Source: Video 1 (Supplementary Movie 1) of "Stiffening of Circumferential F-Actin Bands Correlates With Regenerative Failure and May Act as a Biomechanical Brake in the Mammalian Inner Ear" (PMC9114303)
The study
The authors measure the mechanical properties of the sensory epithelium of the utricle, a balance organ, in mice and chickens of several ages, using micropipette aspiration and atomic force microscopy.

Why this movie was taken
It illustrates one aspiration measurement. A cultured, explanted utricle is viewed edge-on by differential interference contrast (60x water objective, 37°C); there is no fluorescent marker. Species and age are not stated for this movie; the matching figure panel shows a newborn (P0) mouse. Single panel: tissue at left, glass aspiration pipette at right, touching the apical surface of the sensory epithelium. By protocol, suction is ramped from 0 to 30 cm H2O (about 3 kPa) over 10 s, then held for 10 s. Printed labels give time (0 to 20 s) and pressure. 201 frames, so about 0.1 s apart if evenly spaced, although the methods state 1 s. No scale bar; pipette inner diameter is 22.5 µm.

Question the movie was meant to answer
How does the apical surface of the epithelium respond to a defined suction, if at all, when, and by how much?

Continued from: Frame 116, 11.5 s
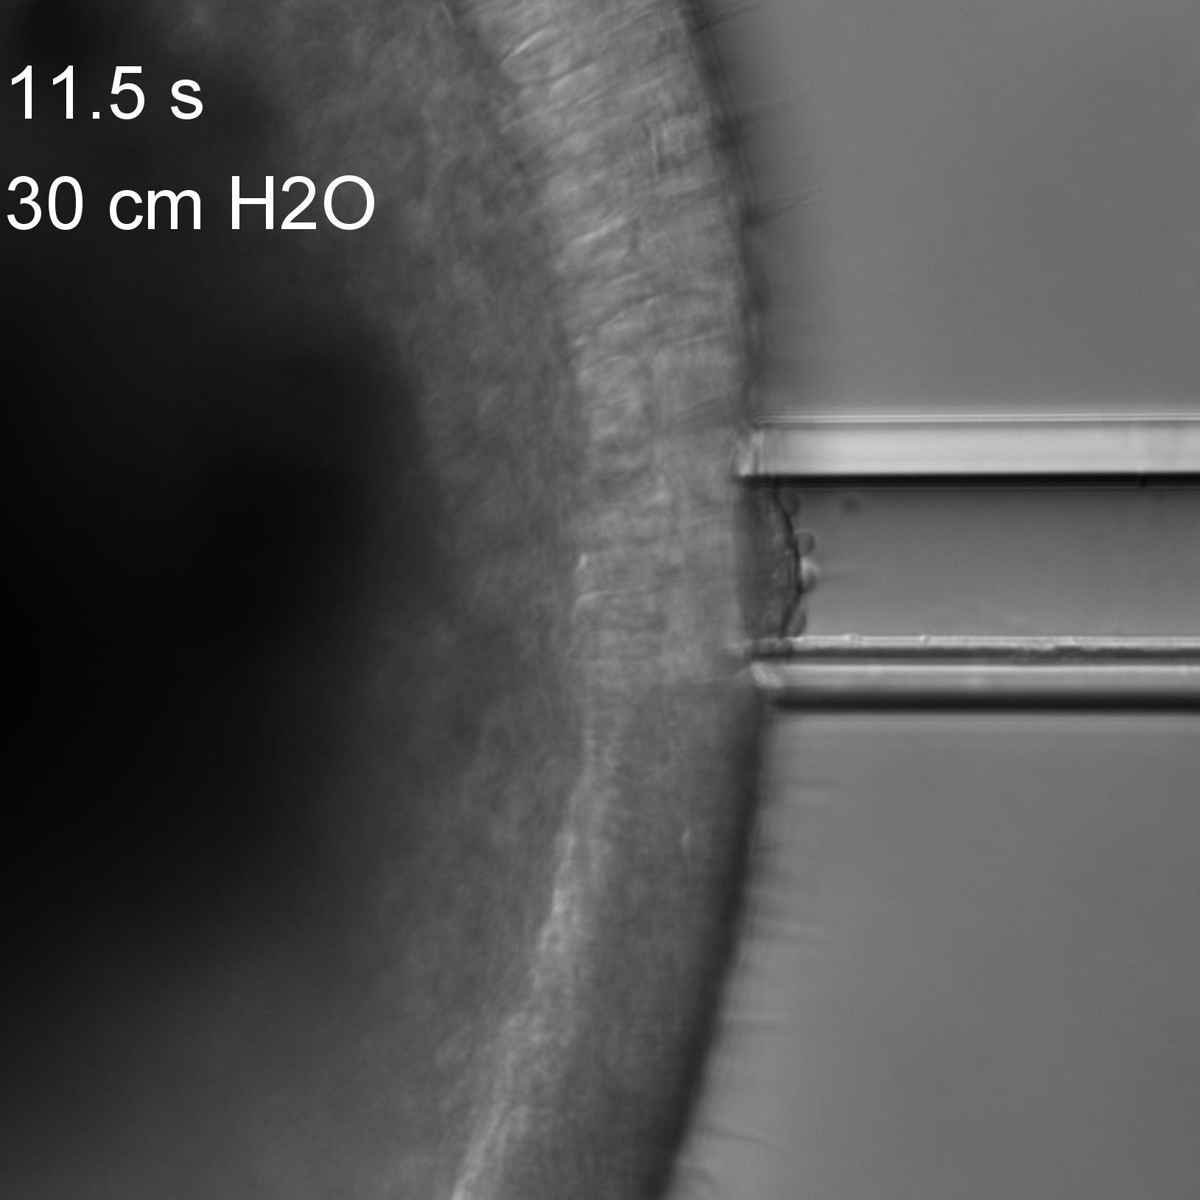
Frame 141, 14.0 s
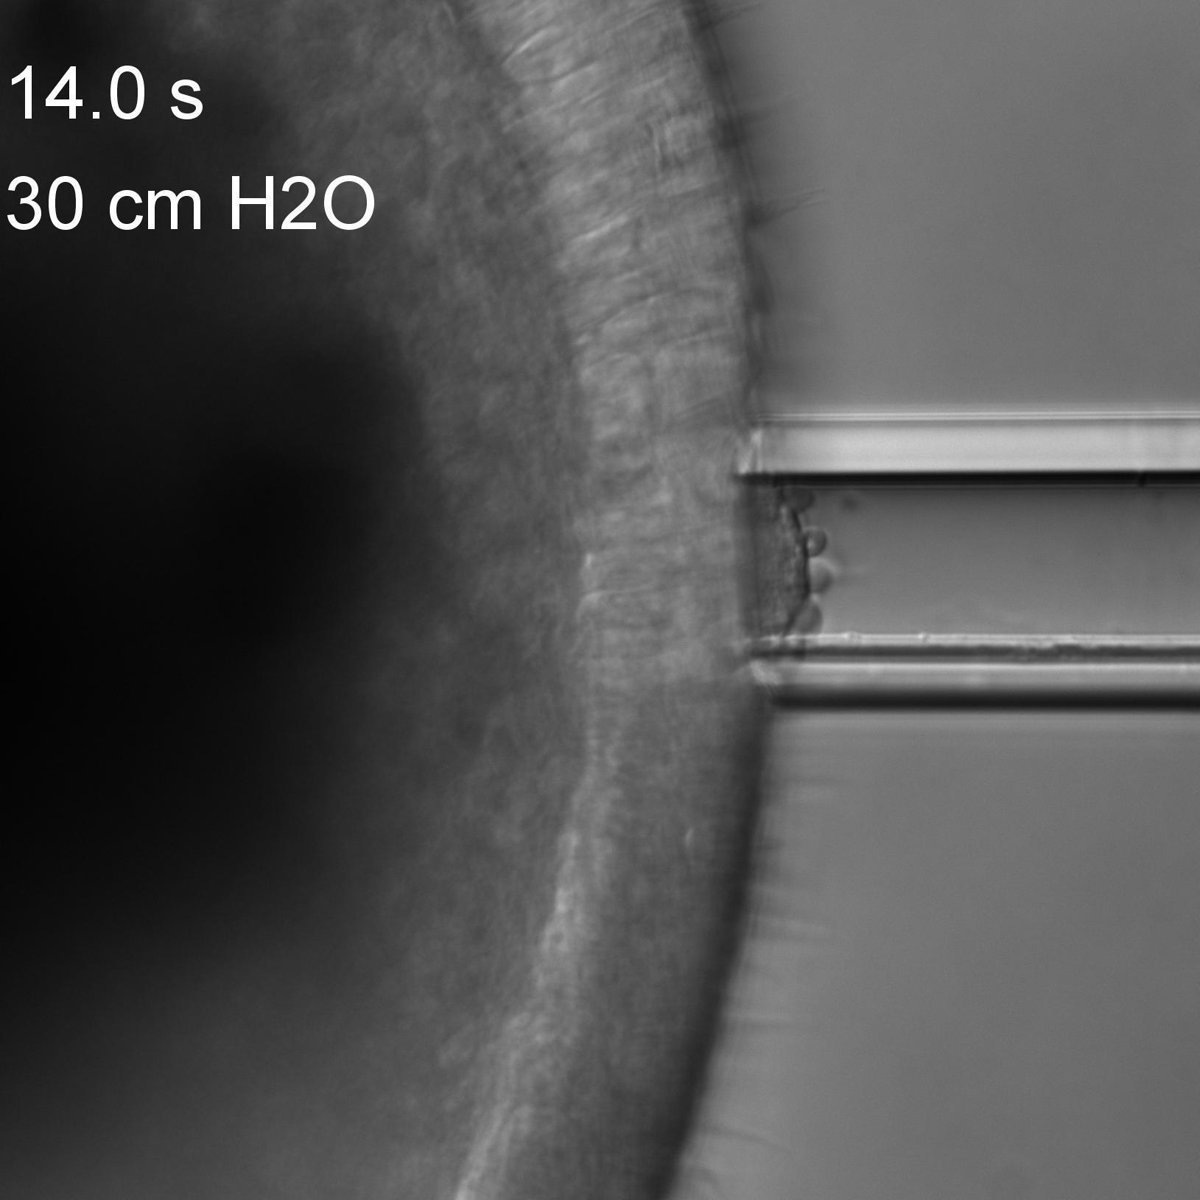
The epithelium is still creeping under constant suction, but much more slowly. The cap gains about 1 µm, reaching roughly 6.5 to 8 µm beyond rest, at about a third or less of its previous average speed, with most of the advance early in the interval. Slowing under a steady load fits a viscoelastic solid approaching a limit better than steady flow or progressive tearing. The basal ends of the cells beneath the mouth follow by about 0.6 µm, and the flanks and stroma by 0.3 to 0.4 µm. Part of the advance is therefore displacement of the whole cell layer, and part of that is the explant moving bodily or bending toward the pipette.

The blebs swell into distinct round protrusions about 4 to 5 µm across, growing mainly before about 13 s, with few if any new ones. A continuous cap boundary persists beneath them, which favours membrane lifting off a surviving cortex or cuticular plate over herniation of whole apices. In other cells, blebs stop growing as pressure equalises or actin reassembles under the membrane; either could apply here. None has visibly retracted or burst.

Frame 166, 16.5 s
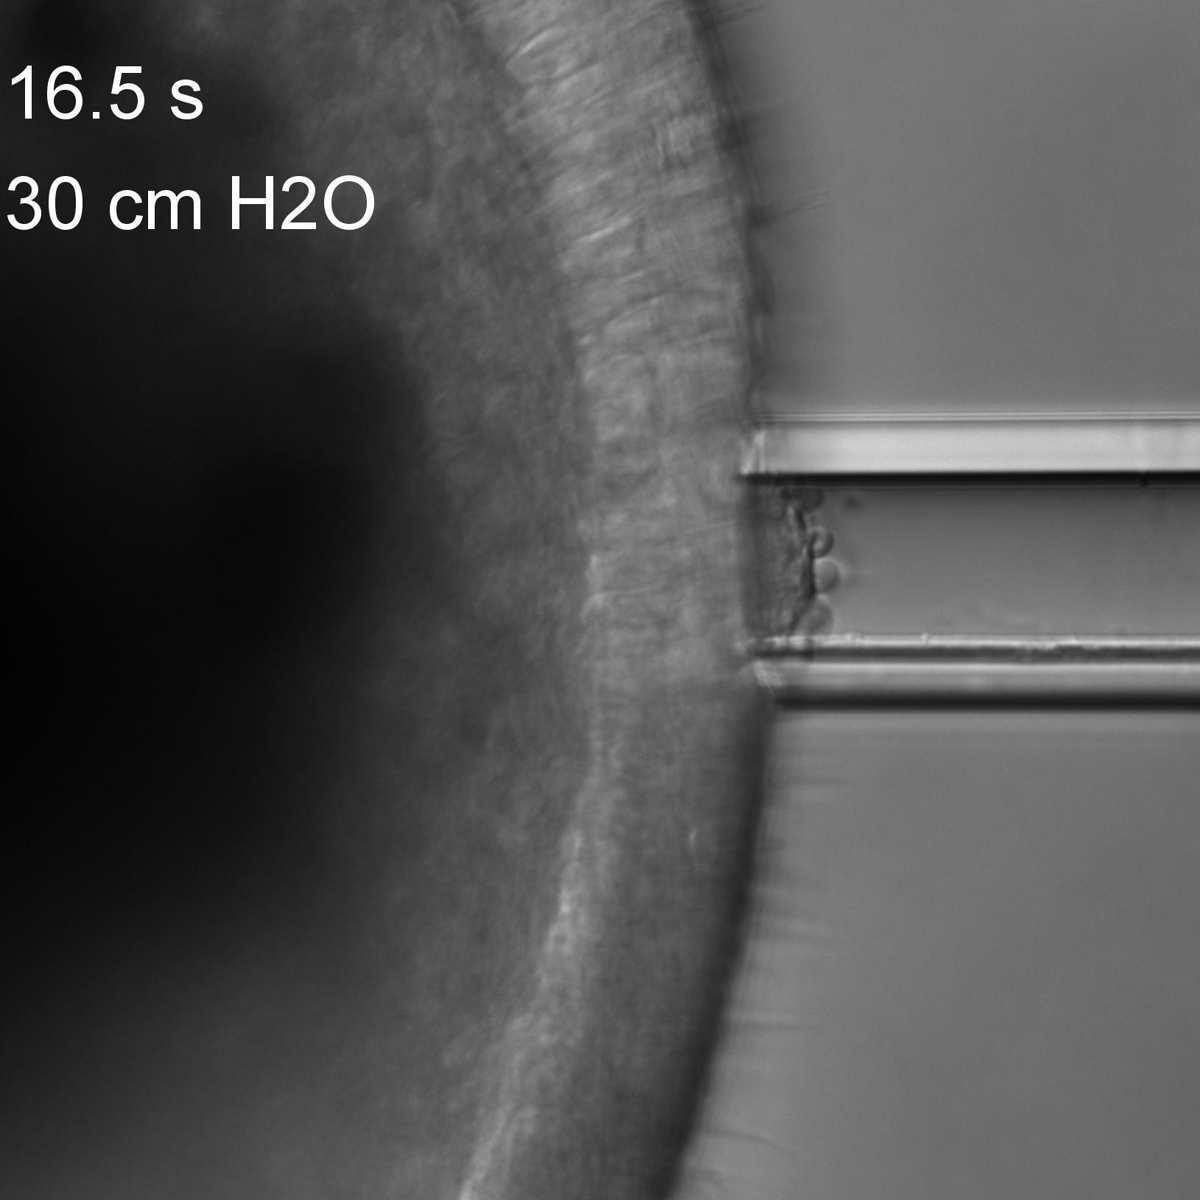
The epithelium keeps creeping at constant suction, but its local deformation is approaching a plateau: the cap gains only about 0.8 µm in 2.5 s, reaching roughly 7.5 to 8.5 µm beyond rest. The basal ends of the cells beneath the mouth advance by about 0.6 µm, so these cells are hardly lengthening any further. The flanks and stroma advance about 0.4 to 0.5 µm as well, so more than half of the remaining movement is probably the explant shifting or bending as a unit toward the pipette. This is compatible with a viscoelastic solid near its limit, but a very slow flow, or slip of the explant on its mount, cannot yet be excluded.

The blebs ride forward with the cap. Most become slightly rounder and more sharply outlined but barely larger, while the one against the lower pipette wall still lengthens a little; none retracts or bursts. Beneath them, the cap boundary has become more jagged while staying continuous. Neighbouring apices may be giving way unequally between stiffer junctions or cuticular plates, or the cortex may be buckling or contracting under detached membrane. Without a membrane or actin label, these cannot be separated.

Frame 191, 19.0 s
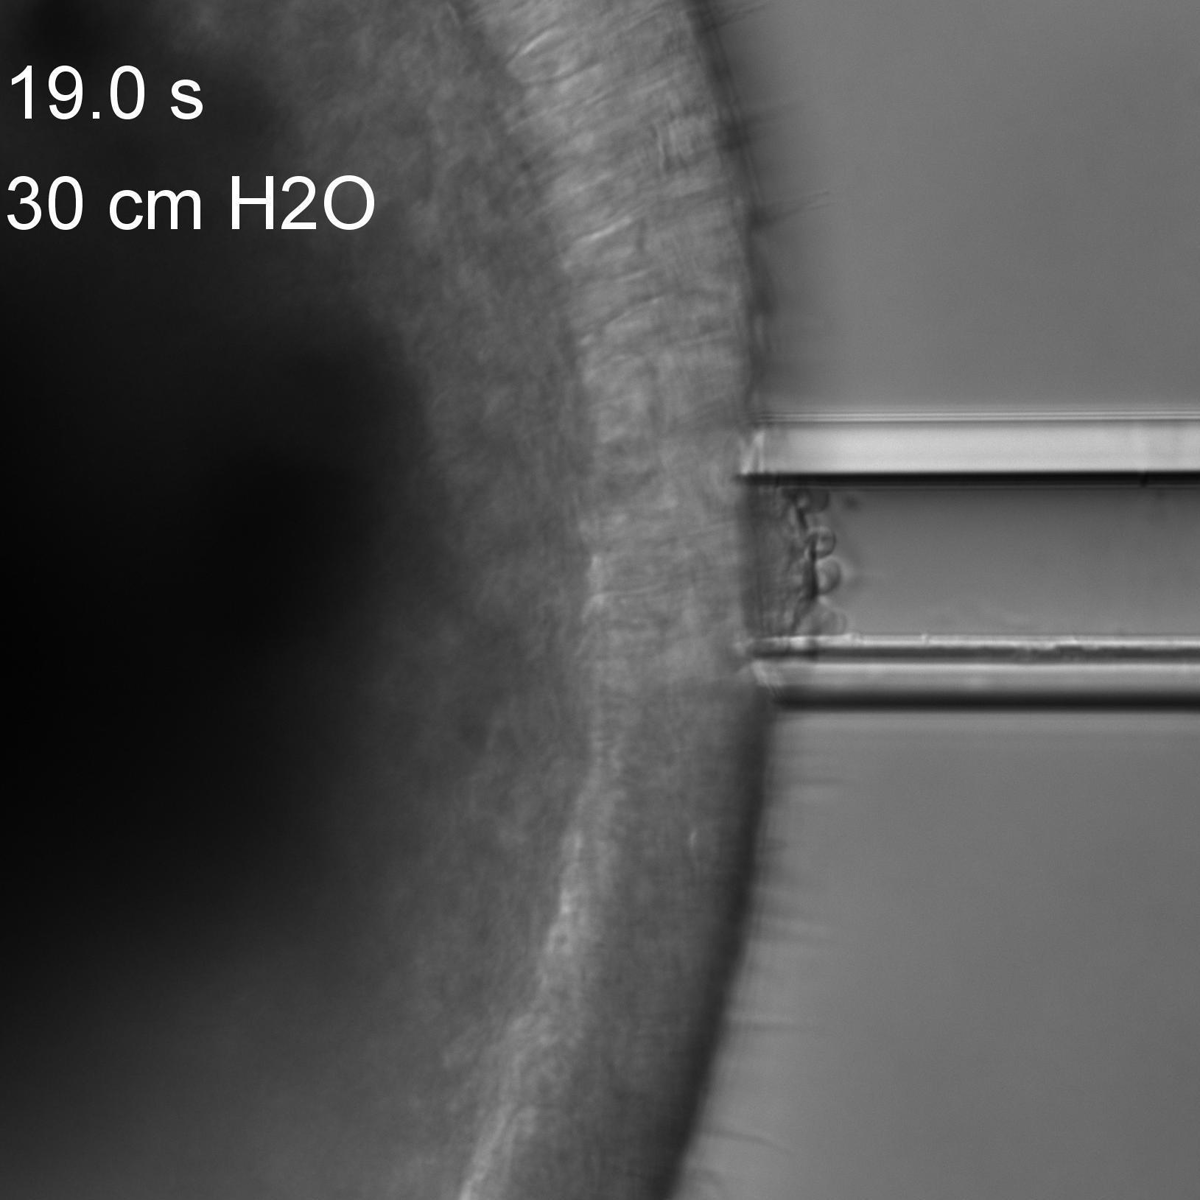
The epithelium is nearly at a standstill under constant suction. The cap advances by only about 0.3 µm in 2.5 s, to roughly 7.5 to 9 µm beyond rest, without any jump. The basal ends of the cells beneath the mouth and the flanks move by about 0.1 µm or less, so the deeper attachments are probably now balancing most of the pull. The half-space model gives an apparent modulus of about 4 kPa, roughly half its value at peak pressure. That drop reflects time-dependent softening mixed with movement of the whole explant, and blebbing and the layer's finite thickness make the figure rough.

The main blebs persist, but the one against the lower pipette wall changes abruptly at about 16.9 s: it turns paler within about 0.1 s, and a second, fainter outline appears about 1 to 1.5 µm beyond the first and remains. Its membrane has probably peeled further or budded a secondary bleb; a brief rupture that resealed, or one bleb sliding over another, could look similar. The jagged boundary beneath the blebs creeps outward in step with their tips, which stay about 3 µm ahead, so cortex is not visibly catching up with detached membrane. No bleb clearly retracts, and recovery cannot be judged while suction continues.

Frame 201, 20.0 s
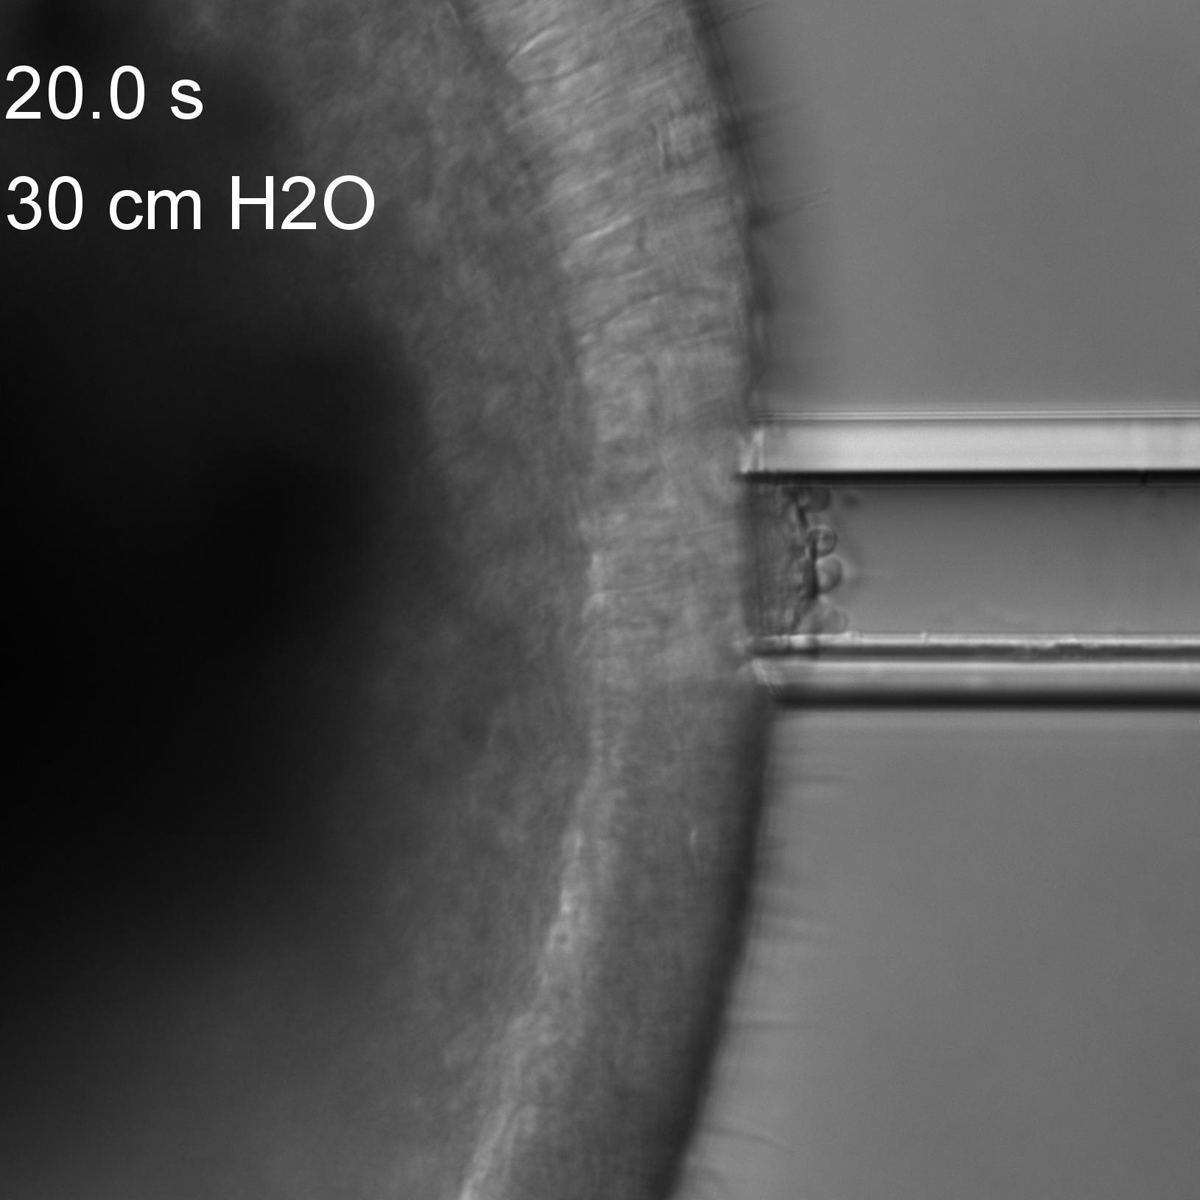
The epithelium holds almost still under constant suction, with elastic resistance probably now nearly balancing the pull. Over this last second the cap stays roughly 7.5 to 9 µm beyond rest, any advance being no more than about 0.3 µm. The basal ends of the cells and the flanking bundles do not move measurably either. The blebs keep their size and outline, so cytosol inflow and membrane detachment have probably stalled too; the bleb along the lower wall spreads no further.

Little displacement early in the ramp, a faster advance near peak pressure with one abrupt step soon after it, then decelerating creep fit a viscoelastic solid better than a freely flowing or tearing sheet. One second is too short to exclude very slow flow, however, and part of the creep was the whole explant moving. About half of the final displacement came during the hold, so any stiffness value depends on when it is read. Because suction is never released here, the movie cannot show how much of the strain is recoverable or whether the blebs would be reabsorbed.

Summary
The utricle's sensory epithelium is a sheet of hair cells and supporting cells. Its apical junctions, actin network and cuticular plates probably resist suction together with the cell bodies and stroma. Its surface stayed nearly flat to 5 s (15 cm H2O), bowed 1 to 2 µm by 7.5 s, and formed a cap of 3 to 5 µm at peak suction (10 s). During the hold it reached 5.5 to 7 µm at 11.5 s, 7.5 to 8.5 µm at 16.5 s and 7.5 to 9 µm at 20 s. This was not purely smooth creep: at about 10.7 s the cap lurched some 1.5 µm, partly sprang back and settled within about 0.4 s, then crept ever more slowly. Blebs emerged from about 10.0 to 10.3 s and persisted.

The surrounding tissue moved too. Flanks and stroma tens of micrometres from the mouth shifted nearly 2 µm toward the pipette, starting near 6 s and about 60% complete by 11.5 s, while basal ends beneath it moved about 3 µm. Decelerating creep fits a viscoelastic solid best, but part of it is movement of the whole explant.

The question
The movie clearly shows that the apical surface responds: it is drawn into the pipette without visible tearing. It only partly answers when and by how much. Compare 0.0 and 5.0 s (at most about 1 µm), then 10.0 s (3 to 5 µm), 11.5 s, 16.5 s and 20.0 s (7.5 to 9 µm). Movement begins at about 6 s, is clear by 7.5 s, and about half follows peak pressure. Local deformation, corrected for tissue shift, may be nearer 6 to 7 µm. Seal quality, scale based on the bore, and a rest position hidden by the rim limit precision. One explant without release cannot establish an elastic modulus, recovery, or differences with age or species.

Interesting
1. Rounded protrusions swell from the cap just after peak suction, then nearly stall; at 16.9 s the one on the lower wall abruptly gains a second outline. They are probably membrane blebs; I am fairly confident. In another movie of this paper, a newborn (P0) utricle with γ-actin–GFP shows faint round outlines beyond a bright actin cap, as detached membrane would. In stem cells, suction of only 0.15 to 0.71 kPa detaches membrane from cortex (PMC4255193), so this surface seems well anchored, though the settings differ. Membrane and hair-cell labels would identify their source, and releasing suction would show whether they retract.

2. Tissue well outside the mouth shifts toward the pipette, and joins the lurch at 10.7 s while the pipette stays still. The sheet may spread load through its junctions, or the whole explant may bend or slip, or pressure may have jumped. I am confident of the movement, but not its cause; mistimed frames could exaggerate the rebound. A recorded pressure trace and firmer mounting, with junction disruption, could separate these.

3. The cap boundary becomes jagged beneath the blebs between 11.5 and 16.5 s. Neighbouring apices may yield unequally, perhaps with stiff hair-cell plates among softer supporting cells, or cortex may buckle or contract. My confidence is low. Imaging labelled actin and myosin during suction, with and without myosin inhibition, would test this.

